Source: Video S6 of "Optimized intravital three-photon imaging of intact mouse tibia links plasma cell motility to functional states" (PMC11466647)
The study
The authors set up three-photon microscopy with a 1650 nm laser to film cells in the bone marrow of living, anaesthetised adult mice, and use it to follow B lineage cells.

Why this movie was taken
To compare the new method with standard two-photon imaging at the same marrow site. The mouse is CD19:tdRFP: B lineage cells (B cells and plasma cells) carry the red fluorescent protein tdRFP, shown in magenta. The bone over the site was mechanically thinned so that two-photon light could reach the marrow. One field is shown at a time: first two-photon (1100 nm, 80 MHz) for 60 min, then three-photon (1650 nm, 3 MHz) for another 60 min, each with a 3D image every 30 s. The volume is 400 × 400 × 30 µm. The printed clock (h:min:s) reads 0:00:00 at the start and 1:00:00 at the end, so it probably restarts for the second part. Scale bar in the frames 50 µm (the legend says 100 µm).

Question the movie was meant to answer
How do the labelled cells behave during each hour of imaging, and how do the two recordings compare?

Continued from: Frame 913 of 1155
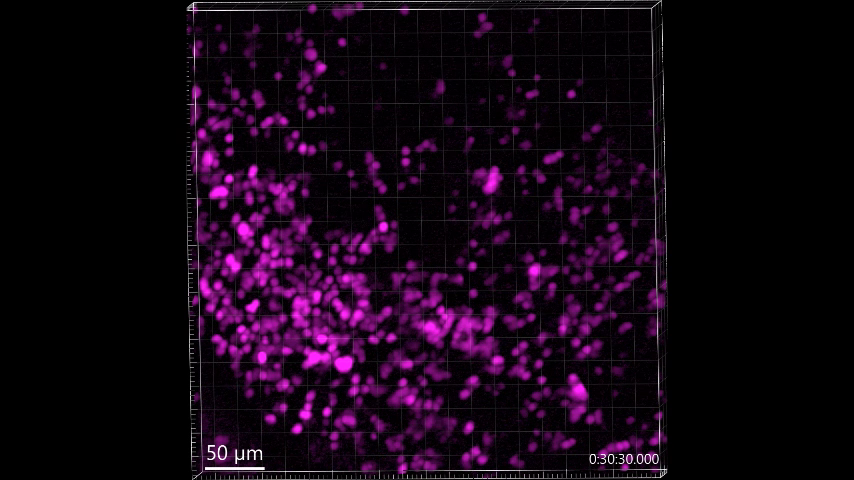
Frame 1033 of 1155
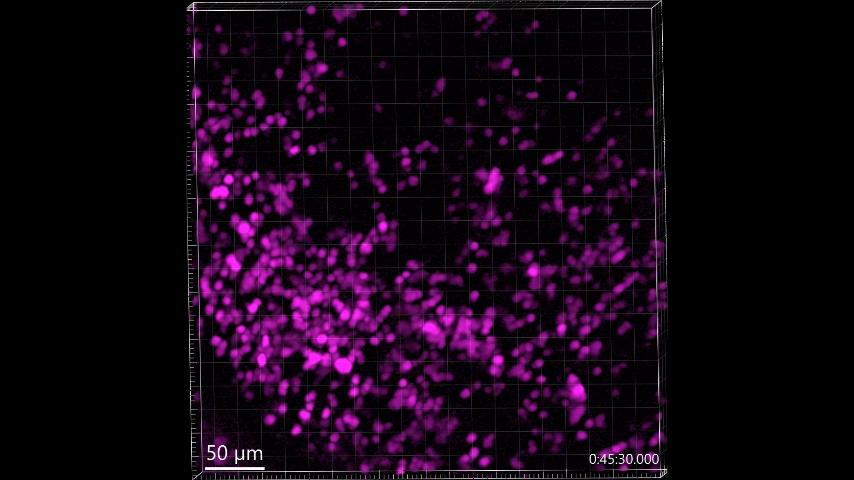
Bright B lineage cells remain well retained after 45 minutes of three-photon imaging: about three quarters can still be followed, including the elongated bright body and cells of the bright cluster, so adhesion in the niche remains the simplest explanation for them. Of the small, dimmer cells only about half can be followed this long. Those have moved just 2–3 µm, but the rest have moved, changed depth or become too faint, so their neighbourhoods are less stable.

Some cells clearly travel. In the sparse marrow above the packed region, two dim cells advance side by side by about 15–18 µm between 39.5 and 45 min, roughly 3 µm per minute, which fits crawling. Nearby, two bright touching cells keep together until 44.5 min; by 45 min one lies about 10 µm from its earlier place, and at 45.5 min it has come part of the way back. About 20 µm per minute is fast for crawling, so another cell arriving from a different depth, or a brief push by flow, are real alternatives. A small cell also comes to lie against a bright round cell at the lower edge of the packed region from about 35 min and stays, probably arriving from another depth.

The signal loss has not deepened: the number of bright spots is steady and several dim cells become visible among the sparse cells. This makes progressive bleaching a weaker explanation, and favours small focal shifts or movement in depth. No spreading rounding or blebbing is visible.

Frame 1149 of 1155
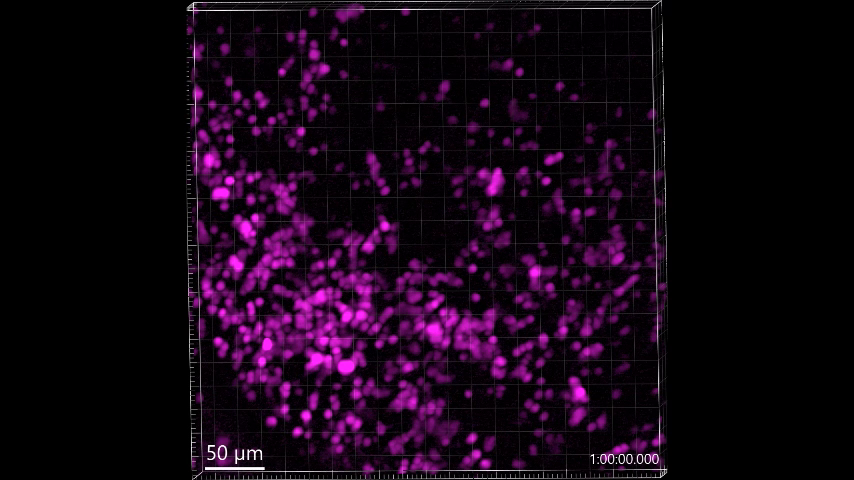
The marrow still retains many B lineage cells at the end of the three-photon hour, the bright ones best. The elongated body, the bright cluster and the compact round body keep their places, and nearly three quarters of the bright cells can be followed for the whole hour, with a median net shift near 2 µm, whereas steady crawling at even 1 µm per minute could have carried a cell about 60 µm. Only about a third to a half of the smaller, dimmer cells can be followed that long, so their retention is less certain.

A few cells still move. At the margin of the sparse marrow above the packed region, a bright cell that had been nearly still sets off at about 55 min and covers about 13 µm in 3 min, with its fastest steps near 10 µm per minute. Just above it, a second bright cell leaves its place at 57.5–58 min, and at 58.5 min a bright cell sits there again as the first one vanishes from below. The first cell may have taken the vacant place, but a jump of about 18 µm in 30 s is very fast for crawling, so exchange in depth cannot be excluded. At the lower edge of the packed region, one cell brightens as the cell next to it shrinks in profile, probably through opposite changes in depth.

This late movement, with no widespread blebbing, argues against gross damage. Both methods show still bright cells with sparse local motility, but subtle stress and any real difference in speed remain untested.

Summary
Bone marrow supports developing B cells, readmits recirculating ones and keeps plasma cells in stromal niches. Here tdRFP shows the B lineage alone: many small, rounded cells and fewer large, bright ones, some probably plasma cells. They are unevenly spread, with a crowded region and sparse marrow above it.

In the two-photon recording (clock 0:00–0:30) about 80% of cells could be followed to the end and typically shifted only about 1 µm, while a group near the lower edge kept rearranging and one bright cell slid about 12 µm away from its partner. In the three-photon recording (0:00–1:00) the elongated body, the round body and nearly three quarters of the bright cells stayed, but only about half of the dim cells could be followed to 30 min and about a third to 60 min. Two dim cells advanced 15–18 µm together before 45 min, and a bright cell set off at about 55 min and covered about 13 µm in 3 min. The number of bright spots fell by about 40% in the first half hour and then held steady, while cells that could be followed kept most of their signal. Adhesion to stroma probably explains the retention, though the stroma is unlabelled and anaesthesia could contribute.

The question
The movie answers this partly. Under both methods the bright cells mostly stay in place and a few cells move locally; compare frames 211–451 with 673–1149. Over matched half hours fewer dim cells can be followed under three photons (about 50% against 75%). This could be more movement, but dim cells were already harder to match after one minute, so detection or focal drift may account for part of it. The absence of widespread blebbing, and movement late in the three-photon hour, argue against gross damage.

The comparison is limited. The two-photon clock reaches only 0:30:00 (frame 469), the gap is unknown, the cells are seen as a projection and there is one site. Cells look well separated against a dark background under three photons (673), but frame 211 carries a haze that drops one time point later, so it exaggerates the contrast. Photodamage and true three-dimensional speed were not measured.

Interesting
1. Retention spans the gap. The pattern at the end of the two-photon recording recurs at the start of the three-photon one with a single offset of about 38 µm, as if the field had shifted while many cells kept their arrangement; the large two-photon cluster then corresponds to the lobed, later round body. I am confident of the match, but not that each cell is the same. Photoconverting single cells before the gap would test it.

2. Bright cells are retained longer than dim ones. Long-lived plasma cells are known to be more sessile and clustered than other marrow plasma cells (PMC11186632), so the bright, still cells could be these, but dim cells are also easier to lose. Confidence is moderate. Three-dimensional tracking with a plasma-cell reporter, with and without blockade of CXCR4 or VLA-4, would test it.

3. Some cells move in bouts, and a few may move fast. Cells that sat still for many minutes later travelled 10 µm or more, and streaks 20–35 µm long appeared for one time point under both methods (two-photon 4.5 and 10.5 min, three-photon 2.5 min) beside sharp, still neighbours. The streaks could be cells carried along unlabelled vessels. Confidence is low, because depth is projected. A vessel dye and faster scanning of one plane would separate crawling, flow and artefact.

